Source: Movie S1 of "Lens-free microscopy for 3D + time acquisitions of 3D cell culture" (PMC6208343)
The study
The authors built a lens-free holographic microscope that works inside an incubator. It records a culture from many angles under tilted red, green and blue illumination and computes a 3D volume. They test what it can show of cell behaviour in 3D culture.

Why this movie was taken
It is the whole-field view of the first experiment. RWPE-1 cells (immortalized, non-neoplastic human prostate epithelial) were seeded on the surface of a Matrigel drop, in medium with EGF and 2% serum. There is no fluorescent label and no added beads. Large panel: xy average intensity projection; right: yz; bottom: xz. Colour codes depth along each panel's own projection axis, not cell type; in xy, blue is highest and red deepest. Volume 2.67 × 2.67 × 0.68 mm; objects look stretched along z. Clock is HH:MM since the start of culture, from 67:51 to 278:18, about 69 min per frame. Medium was changed at 234 h. Scale bar 350 µm.

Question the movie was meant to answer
How do the number, size, shape and position of cells and cell clusters change over several days?

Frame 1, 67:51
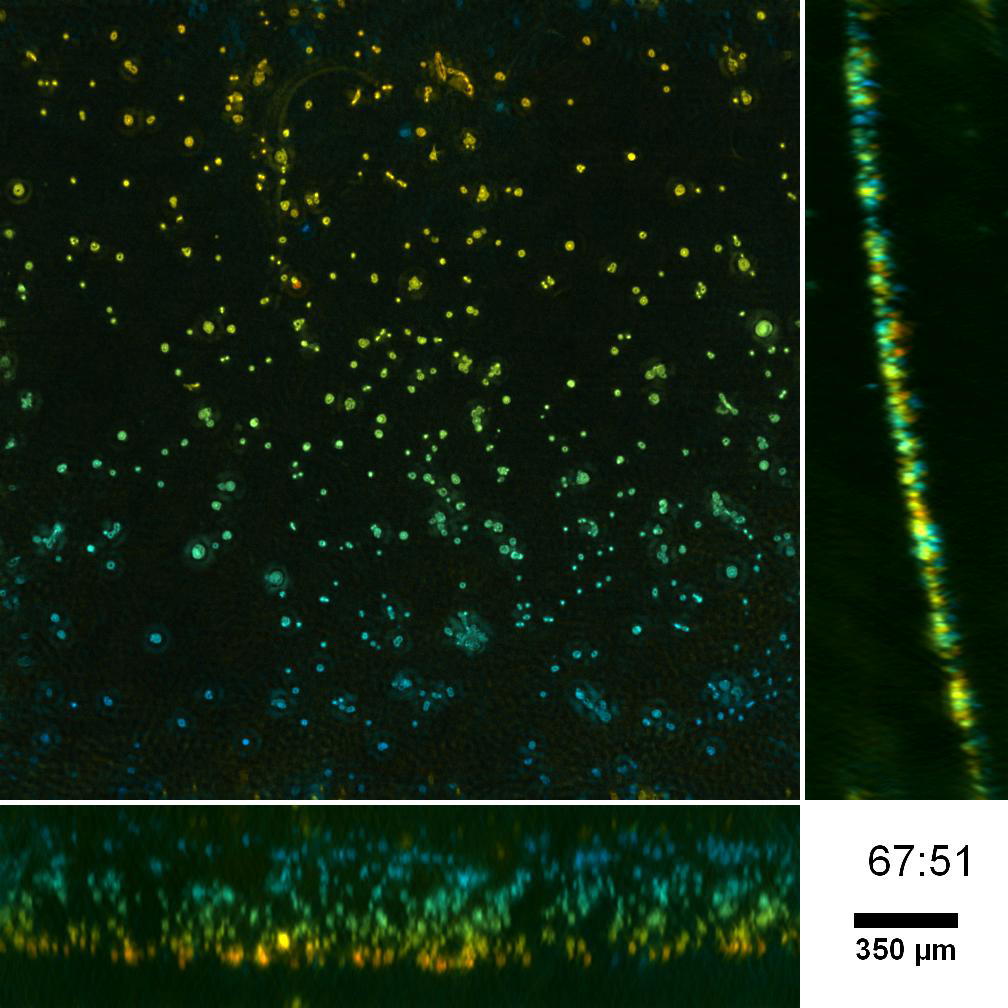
These are RWPE-1 prostate epithelial cells growing on a Matrigel drop, a gel rich in laminin and collagen IV that stands in for basement membrane. In other work, the cells bind such a gel through integrins, divide, hold together through E-cadherin and polarize into hollow acini. EGF supports proliferation and can also promote motility. The cells are unlabelled and visible because they bend and scatter light, so the movie can test how far clusters grow by division, by migration and fusion, or by both, and whether they reshape or move within the gel.

Nearly three days in, the culture is sparse and uneven. Several hundred separate bodies lie along one thin, sloping sheet in the side view, so the cells are still on or near the drop's curved surface rather than spread through its depth. Many are about 20 µm across, fitting single cells or pairs. Others are compact spheroids of roughly 35–70 µm, and some are lobed groups or short chains, with one loose aggregate near 150 µm. Some growth or clumping at seeding has therefore probably already occurred, but one frame cannot separate them. Bright rims alone do not establish lumens, since diffraction also makes rings.

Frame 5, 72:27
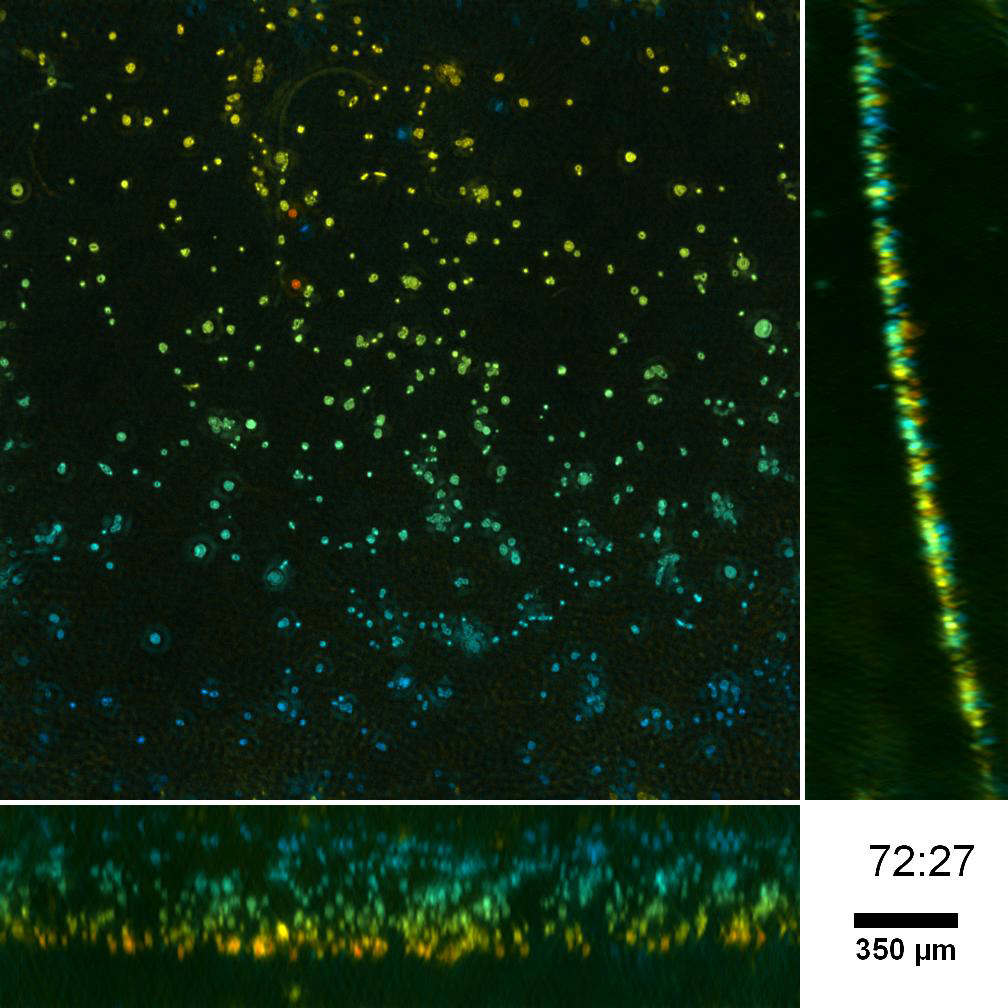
The loose groups are rearranging within hours, while most compact spheroids hold their place and size. On the right flank, one elongated cluster first draws together, then opens into a row of separate bodies spread over about 130 µm. Farther up the slope, neighbouring bodies gather and then extend into a lobed, elongated group. A long group near the shallow-arc mark shortens into a compact clump. Contacts in these groups are therefore reversible, and cells can leave as well as join. Many single cells and pairs are moving too: roughly one in five small bodies travels faster than 8 µm/h.

RWPE-1 cells typically need a day or more to double, so changes this fast point mainly to migration and contraction rather than division. Probably actomyosin pulls cells together against integrin grip on the gel, while immature E-cadherin junctions let them separate; EGF may favour that motility. Stable spheroids probably have stronger cell–cell adhesion, but molecules are not visible here. The cell sheet stays thin in side view, giving no clear sign of invasion into the gel.

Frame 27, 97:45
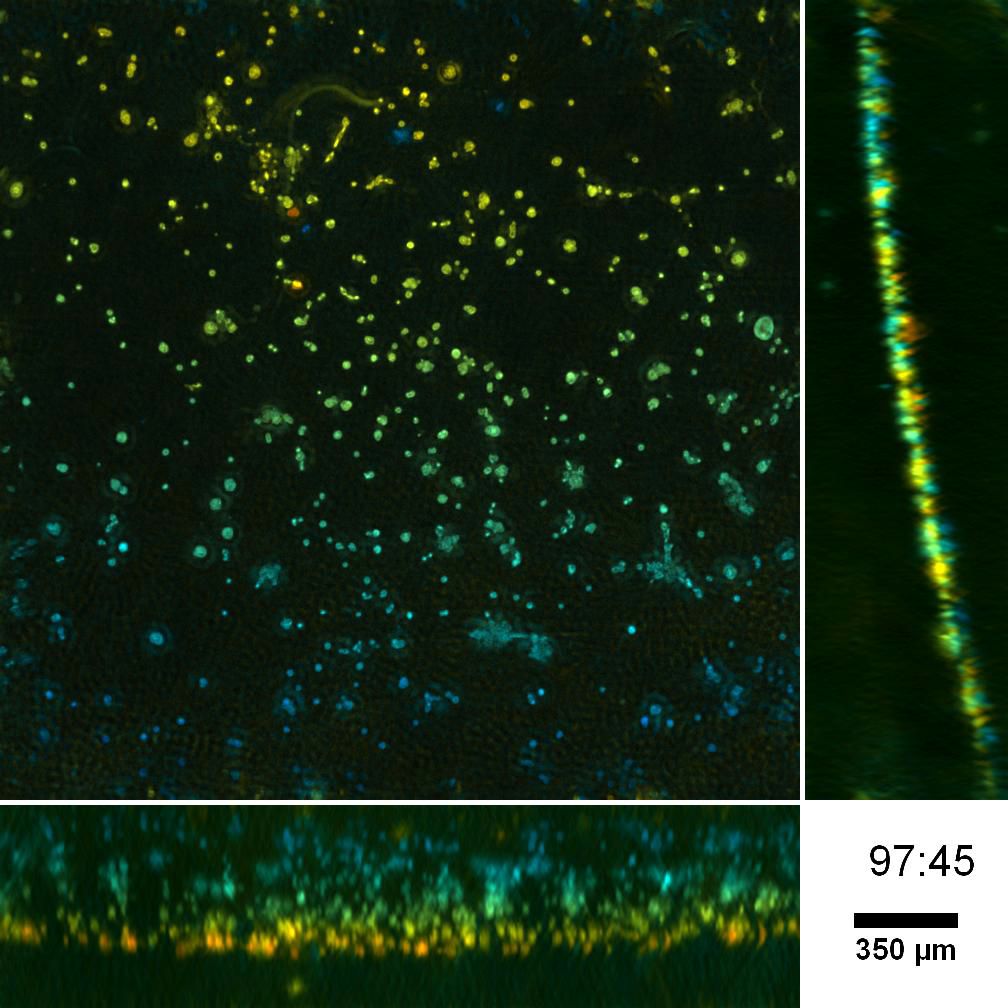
The culture is now building multicellular assemblies by directed migration, with groups travelling toward each other and linking up. A loose group high on the slope gathers, then moves about 220 µm toward the large aggregate, which itself shifts roughly 70 µm to meet it. The group moves fastest around 85–90 h, and a strand joins the two by 95:27. Nearby, cells collect into a branched cluster with a chain roughly 170 µm long. Farther down the slope, another chain spans several hundred micrometres between groups.

Compact spheroids beside these groups hardly move, so the whole gel is not simply shifting; the cells are crawling or pulling themselves together. In airway smooth muscle cells on a Matrigel–collagen gel, contraction is transmitted through the matrix and directs neighbours' movement and branching (PMC11118126). Similar traction could guide these groups, but chemotaxis or protrusions too fine to resolve are also possible.

Some bodies have probably also grown by division: the large isolated spheroid on the right flank widens from about 70 to 80 µm without visibly absorbing a neighbour, though fluid filling or flattening could contribute.

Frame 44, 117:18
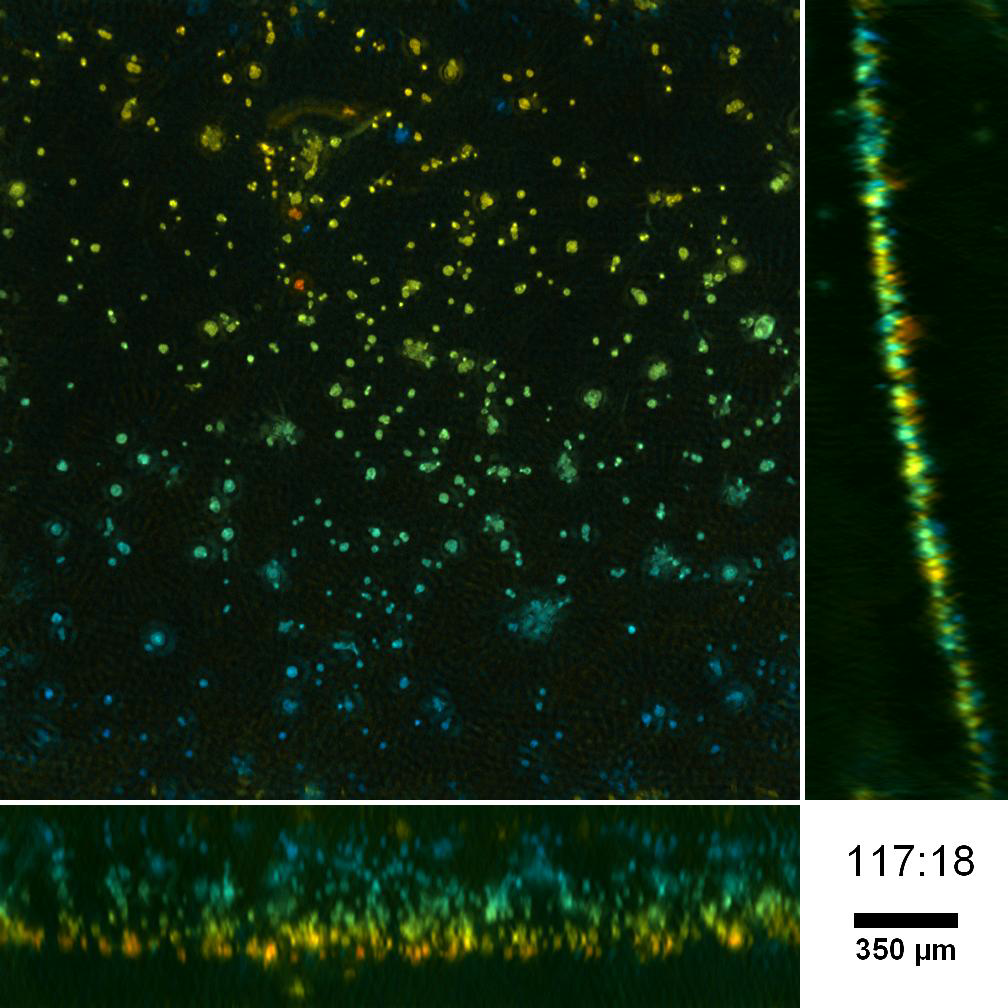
The loose groups are now consolidating: cells that linked up are being drawn into fewer, denser clusters. The two aggregates high on the slope fuse by about 102 h, some 6 h after the strand formed. The merged mass then extends a process downslope toward the branched cluster and shifts roughly 80 µm that way, so it stays motile after fusion. The branched cluster meanwhile takes in most of its chain, leaving an outer body behind. Probably actomyosin contraction and strengthening E-cadherin junctions drive this compaction.

The arc mark now deforms beside a ragged group that is gathering there: its curve flattens, an inner edge folds toward that group, and from about 108 h the outer band is coded deeper, with a few deep bodies on it. The mark is therefore probably a fold in the gel, perhaps pulled by the cells, though gel settling could also fold it.

Contact alone does not commit clusters to fuse. Near mid-slope, two groups joined by a strand around 104:39 are separate again by 106:57, and the upper-sheet contact leaves one rounded spheroid of about 60 µm.

The large right-flank spheroid now has small bodies against one side and a less regular outline, so further widening could include recruited cells. Fewer single cells are moving: about one in ten small bodies exceeds 8 µm/h, half the earlier fraction.

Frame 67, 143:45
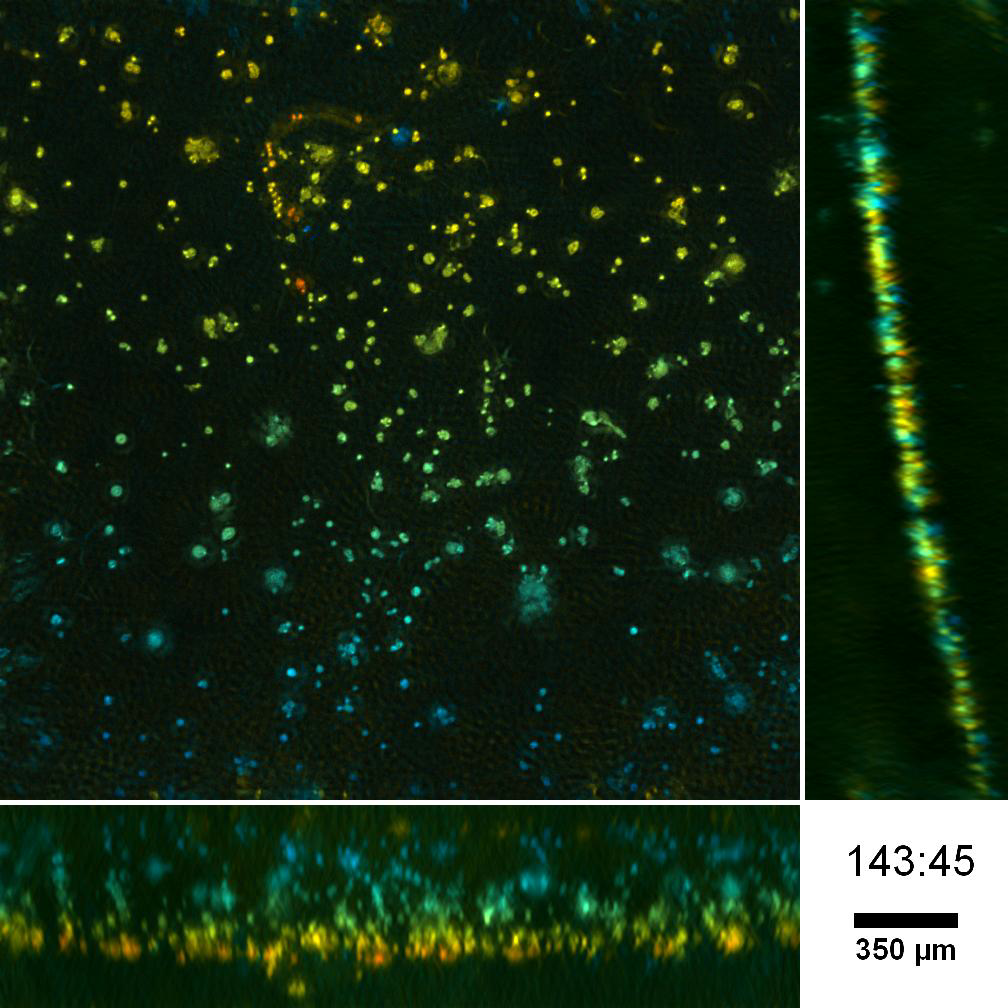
The culture is still consolidating, but a compact shape now proves no guarantee of permanence. The large right-flank spheroid bulges from the cell sheet on its medium side, dims into a broad, faint ring by 126:30 and is gone by 129:57, leaving only small bodies nearby. Probably its integrin anchorage failed and it floated off; rupture or death is also possible. Its loss lowers cluster number without fusion.

A mid-slope spheroid, probably the one that rounded after its strand broke, becomes irregular, shifts roughly 70 µm upslope and sends out a process, reaching about 150 µm overall. Rounding can therefore be reversed, so earlier compaction need not mean mature junctions.

Elsewhere contraction dominates: the large high-slope aggregate withdraws its process and condenses while moving some 90 µm downslope, and a loose right-flank cluster becomes a smooth ball. Near mid-slope, cells line up into a curved chain by 139:09, which partly breaks into separate clumps by 143:45.

Single bodies have become nearly static, with only about 3% exceeding 8 µm/h, so the remaining change comes mostly from clusters.

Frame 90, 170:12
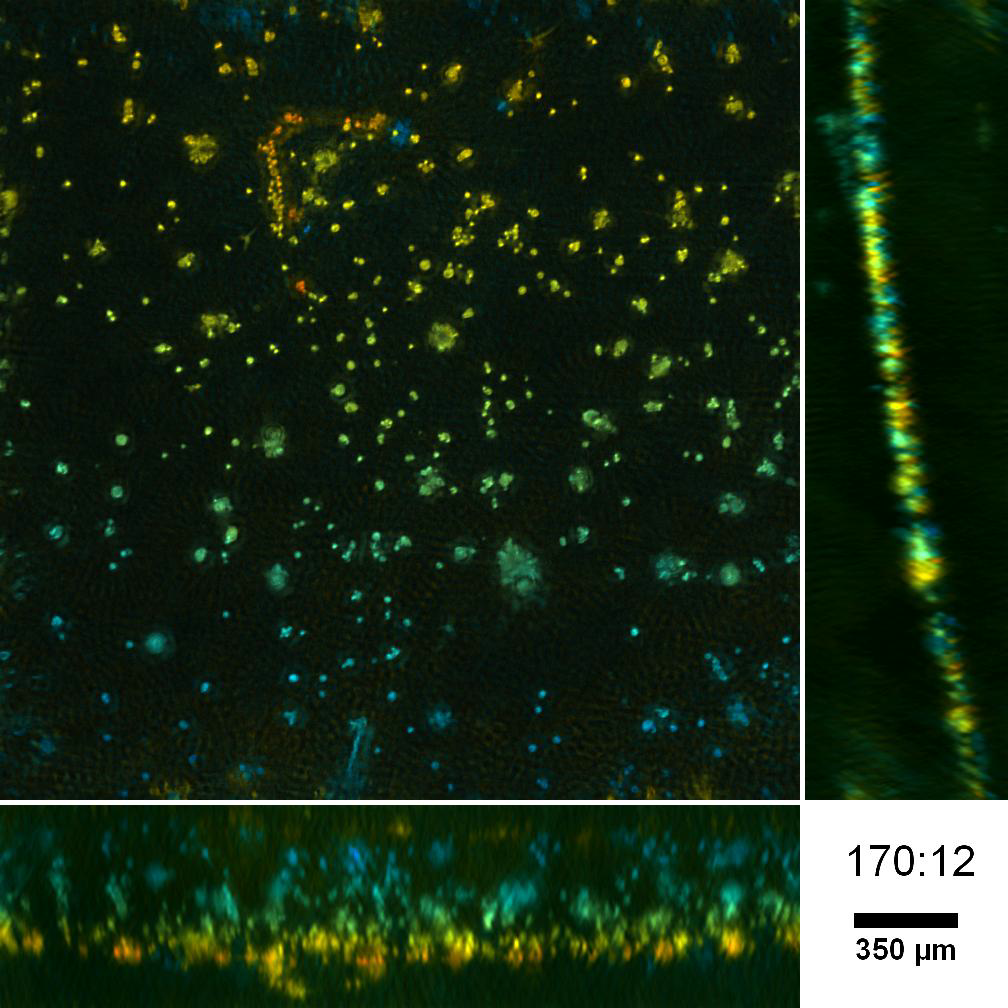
Cells are now populating a track beneath the main sheet, while the sheet itself keeps consolidating. Beside the arc mark, a broken row of deep bodies gradually becomes a nearly continuous L-shaped line, and both side views show a growing bulge on the gel side. The line follows the deep edge of the fold that formed before most of these bodies appeared. Division, migration or both could fill it. That order and the sharp confinement favour contact guidance along a gel fold over matrix-degrading invasion, but that is a guess.

Mid-slope, the elongated spheroid withdraws its process within about 5 h and becomes compact again, so its extension was reversible too. A neighbouring elongated group also rounds up, and cells from the broken chain gather into two clumps. The large high-slope aggregate extends a pointed front downslope that reaches a small cluster; the two have merged by about 167 h, and the front is then drawn in. The aggregate ends about 90 µm farther along: collective protrusion, contraction and recruitment probably all contribute.

At 166:45 and 167:54 faint curved streaks cross the field, probably loose material drifting during acquisition. Most anchored bodies stay, so the disturbance was mild.

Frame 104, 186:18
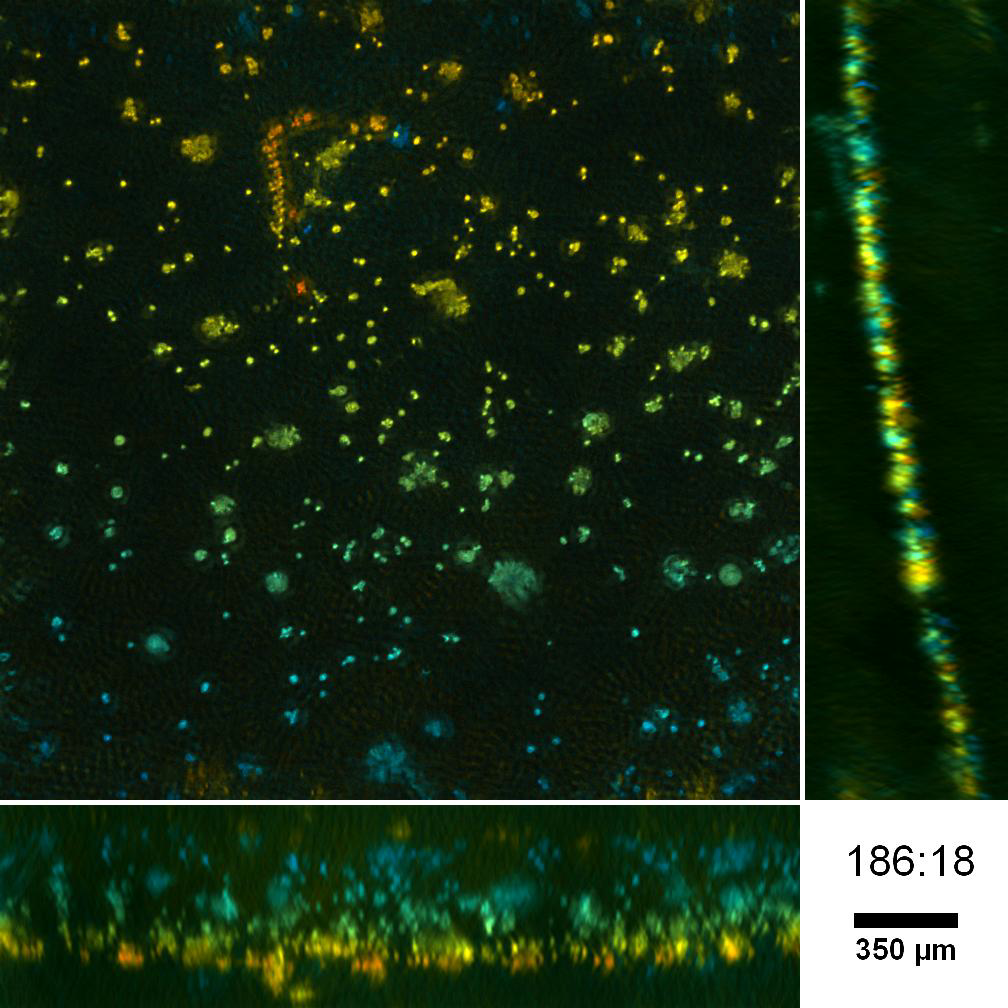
The cells are still pooling into larger assemblies, mostly by collective movement and merging. A mid-slope spheroid descends about 130 µm, covering roughly half of that between 180:33 and 184:00, as cells gather just downslope; they join into an irregular mass about 200 µm long. That burst is too fast for division and fits contraction after contact.

At the highest edge of the slope, a strip over 200 µm long draws up into a compact clump, sends out a long side process around 177–181 h, and rounds again by 184:00. The large high-slope aggregate also becomes rounder, but its downslope advance has stopped. Smooth spheroids nearby barely change.

The other mid-slope spheroid, which had earlier extended and withdrawn a process, carries a thin-rimmed, ring-like swelling of roughly 75 µm from about 173 to 183 h, then becomes a lobed, compact clump. The swelling is coded nearer the medium than the rest of the cluster. A fluid-filled cavity may have inflated and partly collapsed, but a loosely attached body changing its tilt, or diffraction, could look similar.

The deep L-shaped line keeps its course, consistent with confinement rather than spreading invasion.

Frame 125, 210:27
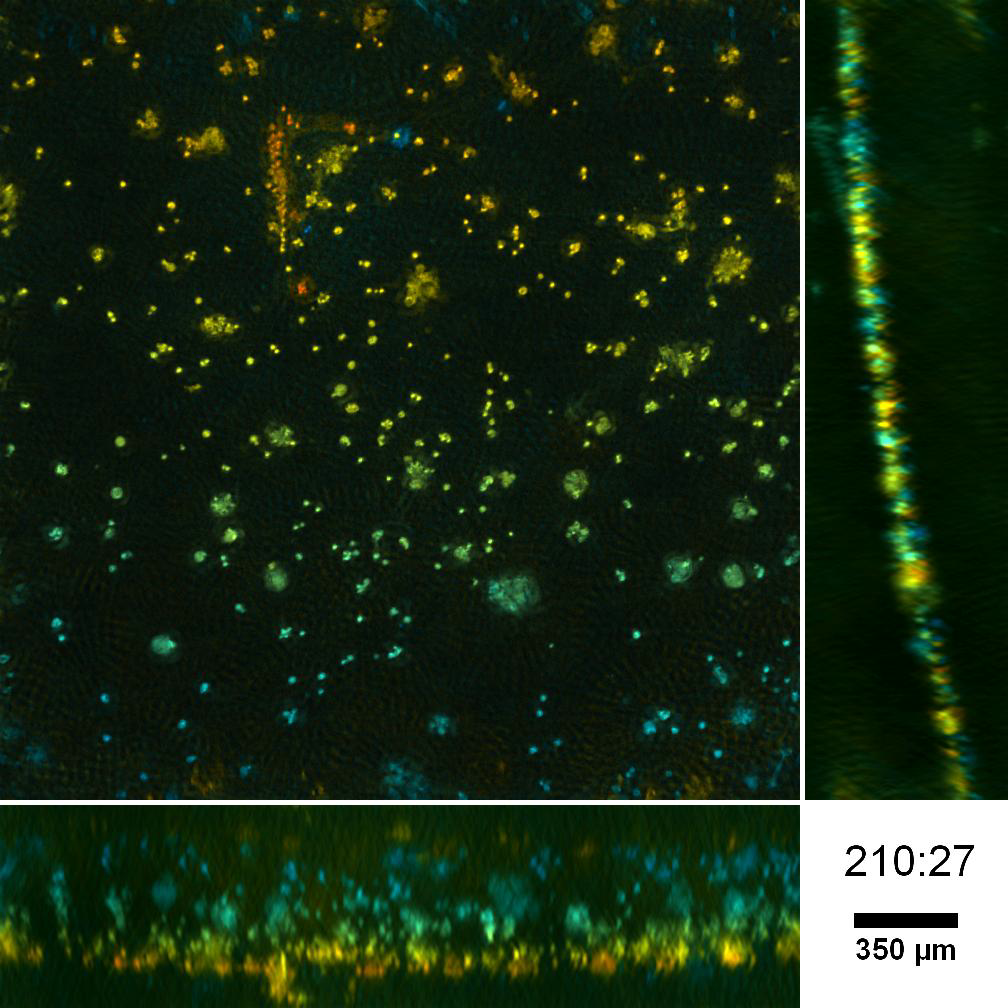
The culture is still remodelling, and clusters now shed large parts as well as merge. The irregular mid-slope mass condenses by about 196 h, then spreads again around 200 h to over 200 µm, one side loosening into rounded bodies. Between 204:42 and 205:51 that loosened side vanishes, halving the mass's projected area and leaving a core of about 120 µm beside a short row of small bodies. Contraction alone would not remove it so abruptly; weakened junctions and anchorage probably let it detach. The mid-slope spheroid that had carried a ring-like swelling does something similar: by 189:45 the ring sits pinched out on its upslope side, and by 190:54 it is gone. A detached fragment or a burst bleb would fit.

Elsewhere traction continues. On the right flank two neighbouring groups stretch toward each other and link by 210:27. The ragged cluster beside them spreads to about 140 µm, its edge breaking into radiating lobes, so it is probably crawling outward or recruiting cells. The large high-slope aggregate extends a front, withdraws it and drifts some 60 µm back upslope by 199 h.

The deep L-shaped line loses cells from its cross-slope arm: a large deep clump there disappears between 202:24 and 203:33. The faint band of the fold stays in place, so the cells left or detached rather than the fold moving.

